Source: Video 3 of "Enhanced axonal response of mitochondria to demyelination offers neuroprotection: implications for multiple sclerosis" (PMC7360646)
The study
The authors follow neuronal mitochondria in myelinated and demyelinated axons, using mouse cerebellar slices, cultured neurons, mouse models and human autopsy tissue.

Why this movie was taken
It belongs to a set of live recordings of Purkinje cell axons in cultured cerebellar slices from mouse pups (slices cut at P10, imaged after 14 days in vitro). Mitochondria carry lentiviral mito-mEOS2, a protein that turns from green to red under 405 nm light. Those in the proximal 50 µm of axon were photoconverted just before filming, so red marks mitochondria already there and green marks unconverted ones; yellow is overlap. One panel, about 85 µm of proximal axon; in the paper's figure the cell body side is on the left. Stacks of 8-12 µm were taken every minute for 20 min (21 frames). No clock or scale bar is visible. File order suggests a myelinated control axon, but the numbering is not confirmed and it could be an axon demyelinated with lysolecithin.

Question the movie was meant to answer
Do mitochondria enter, leave or move along this stretch of axon, in which direction, and how much?

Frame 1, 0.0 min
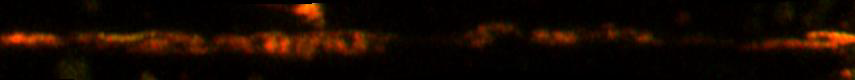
A Purkinje cell axon is using mitochondria to supply ATP and buffer calcium along its first stretch, close to the cell body, where spikes start and ion pumping is costly. In neurons generally, most axonal mitochondria are docked at any one time. A minority ride microtubules, outward on kinesin-1 through Miro and Milton/TRAK, or back toward the soma on dynein. Loss of myelin raises energy demand, and the study asks whether the axon then draws in more mitochondria. Mito-mEOS2 makes this a pulse-chase: converted organelles are residents, so unconverted ones appearing from the presumed soma side would be newcomers.

At the start, the axon holds a nearly continuous file of mitochondria, packed several abreast in one long cluster in the proximal half. Two mitochondria-poor stretches, each roughly 8 µm, separate the more distal groups, unless the axon dips out of the stack there. Nearly all are converted, even beyond the nominal 50 µm, so conversion probably spread further than intended or the crop is offset. A thin strand nearer the soma keeps more unconverted protein, perhaps from incomplete conversion. Labelled mitochondria beside the axon probably belong to other neurites. One frame cannot reveal motility or whether this axon is myelinated.

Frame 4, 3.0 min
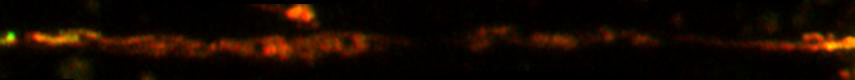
Most of the axon's mitochondria stay docked: the long proximal cluster and the groups beyond the first sparse stretch keep their positions, down to small ring-like gaps in the cluster. The exchange is near the presumed soma end. The thin, partly unconverted mitochondrion noted earlier slides somaward about 5 µm in 3 min, fastest in the first minute, and comes to overlap converted neighbours. That averages roughly 0.03 µm/s, well below typical running speeds in other neurons, so dynein is probably pulling it in short, interrupted runs that minute sampling blurs.

By 3 min a compact, strongly unconverted mitochondrion sits at the soma-side edge, where none was visible before. This is the first candidate newcomer, probably brought outward by kinesin, though it could have drifted into the stack. The converted mitochondrion beside it now ends short of the edge, consistent with a small outward shift. At the distal edge, a mitochondrion with more unconverted signal appears beside the residents; its origin is unclear.

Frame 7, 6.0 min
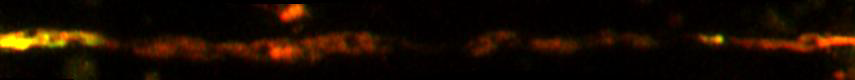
Mitochondria are now moving into this stretch from both ends while most residents stay docked. From the presumed soma side, mitochondria rich in unconverted protein push outward, their leading end advancing about 8 µm in 3 min, mostly after 4 min, and overlapping the residents. This strengthens the case for kinesin-driven entry and makes drift into the stack less likely. The incoming material also carries converted protein, so these organelles may be partly converted or mixed by fusion rather than wholly new; overlap adds to this nearer the cluster.

At the distal end, the mitochondrion of unclear origin is probably the compact one that appears about 10 µm somaward at 4 min as the edge signal fades. That jump implies at least 0.17 µm/s, plausible for a dynein run. It then creeps only about 1 µm per minute, clearing the tip of the thin resident, as if pausing or tethering. The sparse stretch it enters is therefore passable axon.

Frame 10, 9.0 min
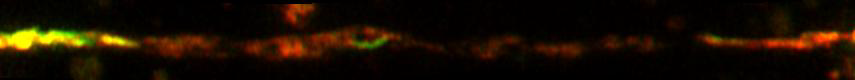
Mitochondria from the presumed soma side keep entering. One separates from the incoming mass by 8 min as a thin rod, its tip about 3.5 µm further out, then stalls where the long cluster begins. More unconverted protein accumulates behind it, so supply from the soma side continues.

By 9 min a slender, almost wholly unconverted mitochondrion, about 4 µm long, lies at the far end of the cluster, curved along one of its gaps. It was absent a minute earlier and is the clearest newcomer so far. If it came from the soma-side group, it covered roughly 30 µm at about 0.5 µm/s, a plausible kinesin run past docked residents. Its path was not captured, so arrival from the distal side or from out of the stack remains possible.

Distally, the compact mitochondrion stops creeping. From 7 min its unconverted signal spreads along a tip continuous with the thin resident, suggesting fusion and matrix mixing, though close overlap could look the same. Most other residents stay docked.

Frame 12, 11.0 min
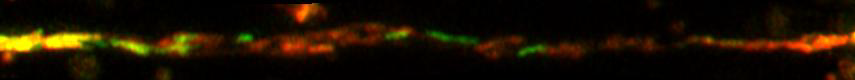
Outward transport now dominates, with unconverted mitochondria streaming through the docked residents. The slender newcomer at the cluster's far end is gone by 10 min, and a similar organelle lies about 10 µm further out, across the first sparse stretch. By 11 min one lies roughly 6 µm beyond that. If it is the same organelle, it averaged about 0.18, then 0.1 µm/s, consistent with kinesin runs broken by pauses, and its origin on the soma side becomes more likely.

A second, longer unconverted mitochondrion appears mid-cluster at 10 min. By 11 min it is probably the long one inside the sparse stretch, about 20 µm on (0.33 µm/s), though minute sampling leaves identities uncertain. Smaller unconverted pieces now lie within and at the end of the cluster, and the incoming group's front has pushed about 5 µm among its soma-side residents.

The sparse stretch therefore carries traffic even though few mitochondria dock there. Most converted residents hold position, so the axon is probably gaining mitochondria rather than exchanging them.

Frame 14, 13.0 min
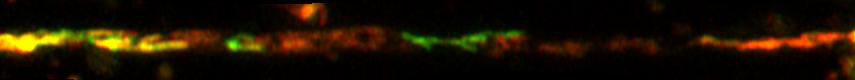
Unconverted mitochondria keep moving outward, and several now gather in the stretch that held few residents. At 12 min, a strand about 9 µm long, carrying both protein forms, lies along the distal part of the cluster. By 13 min it has gone, and a chain about 12 µm long spans the sparse stretch and overlaps the next resident group. The strand probably ran out 9-12 µm (0.15-0.2 µm/s) and caught up with two slower mitochondria there. They may be queued end to end or fused; this resolution cannot tell. The most distal newcomer is missing from 12 min, so its onward transport is unproven.

Converted mitochondria move too, from the opposite end. The outermost distal group, unusually bright at 11 min, dims at 12 min as a thick, mostly converted mitochondrion about 5 µm long appears just somaward, along the thin distal residents. It stays there at 13 min. Because total converted signal in the distal part has risen, it probably entered from beyond view and was carried somaward by dynein, then paused; a focus change there is less likely, since neighbouring groups keep their brightness.

Nearer the soma, the incoming front gains a few micrometres, mostly as mixed-label rods. The small mid-cluster newcomer stays nearly put and appears to lengthen as mixed-label material joins or overlaps it, suggesting a pause or docking.

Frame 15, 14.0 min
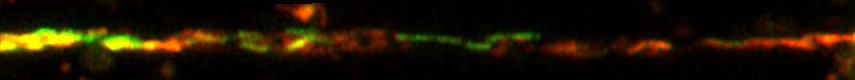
The soma-side supply is still pushing outward: the incoming mixed-label mass thickens and its bright part advances about 2 µm, packing alongside converted residents. Because both protein forms rise together, this is more likely partly converted or fused mitochondria arriving than purely new ones, though focus may add to the brightening.

The mixed rod ahead of it loses unconverted signal from its outer half, while a bright mixed piece about 3 µm long appears mid-cluster, just beyond the small paused newcomer. Part of the rod may have broken away and run roughly 12 µm (0.2 µm/s), but the newcomer could also have divided or shifted outward.

In the sparse stretch, the unconverted chain stays anchored at its soma-side end while its outer tip gains about 1.5 µm and the chain thins. Kinesin may be pulling the front of a tethered or fused chain. Beyond it, the thick converted mitochondrion leaves the thin distal residents, and an equally bright rod about 4 µm long appears over the faint group before the second sparse stretch. The converted signal lost at one place is close to that gained at the other, so it probably ran about 11 µm somaward (0.19 µm/s), as dynein would carry it. The resident group nearer the soma also thickens, perhaps taking a second converted piece.

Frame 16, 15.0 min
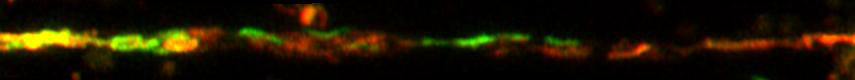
Unconverted mitochondria are still advancing outward, and the chain in the sparse stretch no longer behaves as anchored. Its soma-side end has moved out by about 2.5 µm, and a separate piece about 4 µm long now overlaps the next residents, with its tip roughly 4 µm beyond the chain's former front (about 0.06 µm/s). Kinesin has probably pulled the leading organelle free of a queue. Fission of a fused chain would look the same.

Nearer the soma, strongly unconverted material reaches about 5 µm further into the cluster, lying alongside converted protein that itself sits about 2 µm further out. The two labels remain partly separate, suggesting packing side by side rather than complete matrix mixing. Mid-cluster, the bright mixed piece is gone, and a longer, nearly unconverted rod lies at the paused newcomer's site with a thin strand beyond it. Another arrival is likely, but identities are uncertain.

The bright converted rod continues toward the soma, by about 2 µm in this minute (0.035 µm/s), far slower than its probable run before. Its shape and brightness are kept while the fainter residents stay behind, so it is moving past them rather than being displaced with them. Dynein has probably slowed among docked mitochondria.

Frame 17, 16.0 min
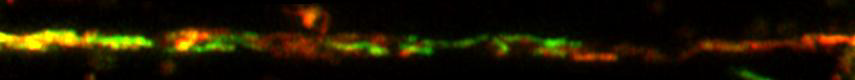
Unconverted mitochondria are still travelling outward, now as a relay between groups. The long rod at the paused newcomer's site mid-cluster is gone, and two unconverted-rich pieces appear at and just beyond the cluster's far end. If it is one of them, it ran 10-16 µm in a minute (0.16-0.26 µm/s), plausible for kinesin with short pauses; in resting mouse nerve in vivo, tracks average about 0.3 µm/s (PMC3876979). That site was therefore a pause rather than lasting docking, although the nearer piece could be the thin strand shifted 2-3 µm.

Behind it, unconverted material now trails several micrometres into the cluster's start beside converted protein. A narrow gap opens between it and the incoming rods, so this group has probably detached and moved on.

Beyond the cluster, the chain's bulk closes up on its detached leader, whose tip gains almost nothing, so traffic is probably queuing again among the residents. The converted rod coming the other way moves about 3 to 4 µm nearer the soma (about 0.06 µm/s) and now meets the front of the unconverted traffic. Its repeated somaward steps make a dynein-driven organelle more likely than a neighbour shifting outward.

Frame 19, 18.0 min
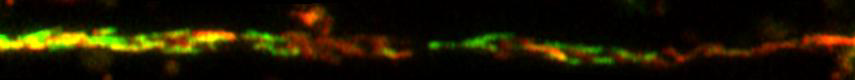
Outward transport now clears most unconverted mitochondria from the cluster's far end while the soma side keeps refilling. The pieces there advance by 17 min; by 18 min only a mixed rod about 3 µm long remains, newcomers occupy the sparse stretch, and a nearly mitochondria-free gap of about 2 µm reopens between them. That stretch is therefore still a passage, not a docking site. The front of the traffic moves about 3.5 µm per minute (0.06 µm/s) alongside residents, probably by kinesin runs broken by crowding.

The converted mitochondrion travelling somaward moves back another 5 µm or so (0.04 µm/s), passing the newcomers. It overlaps unconverted organelles on the way, which probably explains the mixed label along part of it, though fusion could look the same. Sustained movement favours dynein.

Near the soma, the narrow gap behind the detached group closes as mixed-label mitochondria rejoin the cluster; the incoming mass thins at 17 min and is replenished by 18. The detached group advances 4–5 µm, then stalls. The most distal residents stay docked, so net gain remains likely.

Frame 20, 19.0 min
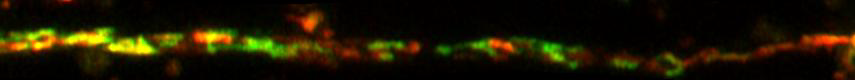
Unconverted mitochondria keep flowing outward through the docked residents, while the converted mitochondrion going the other way steps back again. It now lies about 4 µm nearer the soma (roughly 0.07 µm/s), with unconverted organelles occupying its former place. This repeated movement in one direction strengthens the case for dynein, with opposing traffic passing within one narrow axon.

The traffic's leading edge gains about 2-3 µm, ending in a small looped profile against the thin distal residents, and the newcomers behind it have spread into separate groups. Kinesin probably drew the queue apart, although fission of a fused chain would look the same. The distal residents stay docked.

At the cluster's far end, an unconverted-rich piece about 3-4 µm long appears, so the relay refills that waiting site. The detached group behind brightens but barely advances, perhaps because others have joined it. Near the soma, bright mixed-label material has shifted several micrometres outward, leaving mainly converted protein at the edge, which suggests a lull in supply.

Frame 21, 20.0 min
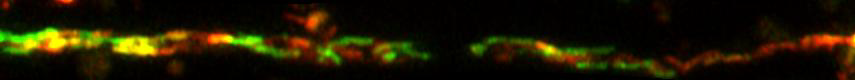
The soma-side supply resumes, so the lull suggested at 19 min was brief: unconverted protein reappears at the edge, and brighter mixed-label mitochondria pack in just beyond it. At the cluster's far end, newcomers now extend over about 10 µm among converted residents, probably because part of the strand behind has run forward.

Beyond the cluster, the rear of the traffic moves outward by about 3 µm (0.06 µm/s), widening the mitochondria-poor gap to roughly 4 µm. The front gains almost nothing: a long unconverted strand replaces the looped profile against the docked distal residents, so kinesin-driven arrivals seem to be queuing there. The converted mitochondrion that had stepped somaward now appears 4-5 µm further out, lying over unconverted label that blurs its identity. It has probably reversed. That would mean a change of active motor rather than a tug-of-war: in reconstituted transport, kinesin-1 is excluded from TRAK complexes carried by dynein (PMC10011603).

Over 20 min, this axon shows mainly outward entry past docked residents. Its labelled area has grown by roughly two-thirds while the middle of the resident cluster keeps its converted brightness, so net gain is likely and not just a change of focus. Its myelination remains unknown.

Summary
This Purkinje axon keeps most of its mitochondria docked, probably to provide local ATP and calcium buffering, while others move past them. In other neurons, kinesin and dynein drive such traffic along microtubules. At 0 min, nearly all visible mitochondria were converted residents. Over the first 3-6 min, unconverted and mixed-label mitochondria began to enter from the presumed soma side, and one probably entered from the distal side. By 9 min, a slender unconverted mitochondrion lay at the far end of the resident cluster. From 10 to 14 min, others crossed the sparse stretch beyond it, with likely steps of 0.1-0.3 µm/s broken by pauses. From 15 to 20 min, the newcomers moved in groups, separating and queuing beside residents. Their front lay about 54 µm along the field at 14 min and 67 µm at 20 min, a net advance near 0.04 µm/s. The sparse stretch then partly reopened. Against this flow, a bright converted mitochondrion appeared among the distal residents at 12 min, probably ran about 11 µm somaward by 14 min, stepped on a further 15 µm or so by 19 min, and probably reversed at 20 min. Most residents held position; the proximal half crept about 2.5 µm outward over 20 min together with structures beside the axon, which is tissue movement rather than transport.

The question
The movie answers partly. Mitochondria do enter and move along this stretch, mainly outward if the soma lies where the paper's figure places it. The comparison of 0 with 9, 14, 16 and 20 min shows this most clearly: unconverted organelles are scarce at first, then occupy much of the proximal two-thirds. Somaward movement is rarer, seen near the soma by 3 min, distally at 4-6 min and in one converted mitochondrion from 12-14 to 19 min. No exit is proven. Net gain is likely: labelled area grew by roughly two-thirds while mid-cluster residents kept their converted brightness. The exact amount is uncertain, because the soma-side signal saturates and overlap hides organelles. Minute sampling hides fast runs and identities. One axon of unknown myelination cannot show whether demyelination changes transport, and four companion recordings, whose condition is equally unmarked, also show unconverted mitochondria entering.

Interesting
1. Newcomers cross the first sparse stretch (10-18 min), yet a gap persists there at 20 min. Docking sites may be patterned, perhaps by local calcium or by syntaphilin, which can stall both motors in vitro (PMC10011603). Confidence is moderate for passage and low for cause. Imaging syntaphilin, calcium and myelin or nodal markers alongside mitochondria would test this.

2. Newcomers arrive in bursts and queue beside residents (13-20 min). Crowding may limit transport, as moving mitochondria in zebrafish axons pause more often near stationary ones (PMC6579510), or supply from the soma may be pulsed. The slow start may only reflect distance from unconverted organelles, since they appear within the first minute in companion recordings; 405 nm exposure could also alter traffic. Confidence is moderate for queuing and low for pulsing. Imaging every second or two, with unconverted controls, would help.

3. Much of the incoming material carries both labels, and a compact distal mitochondrion seemed to blend with a resident (7-9 min): its unconverted signal spread while its total changed little at first. Fusion could let newcomers renew docked mitochondria, but stretching, partial conversion or overlap is equally possible. Confidence is low. Converting single mitochondria under super-resolution, with and without mitofusin loss, would distinguish these.

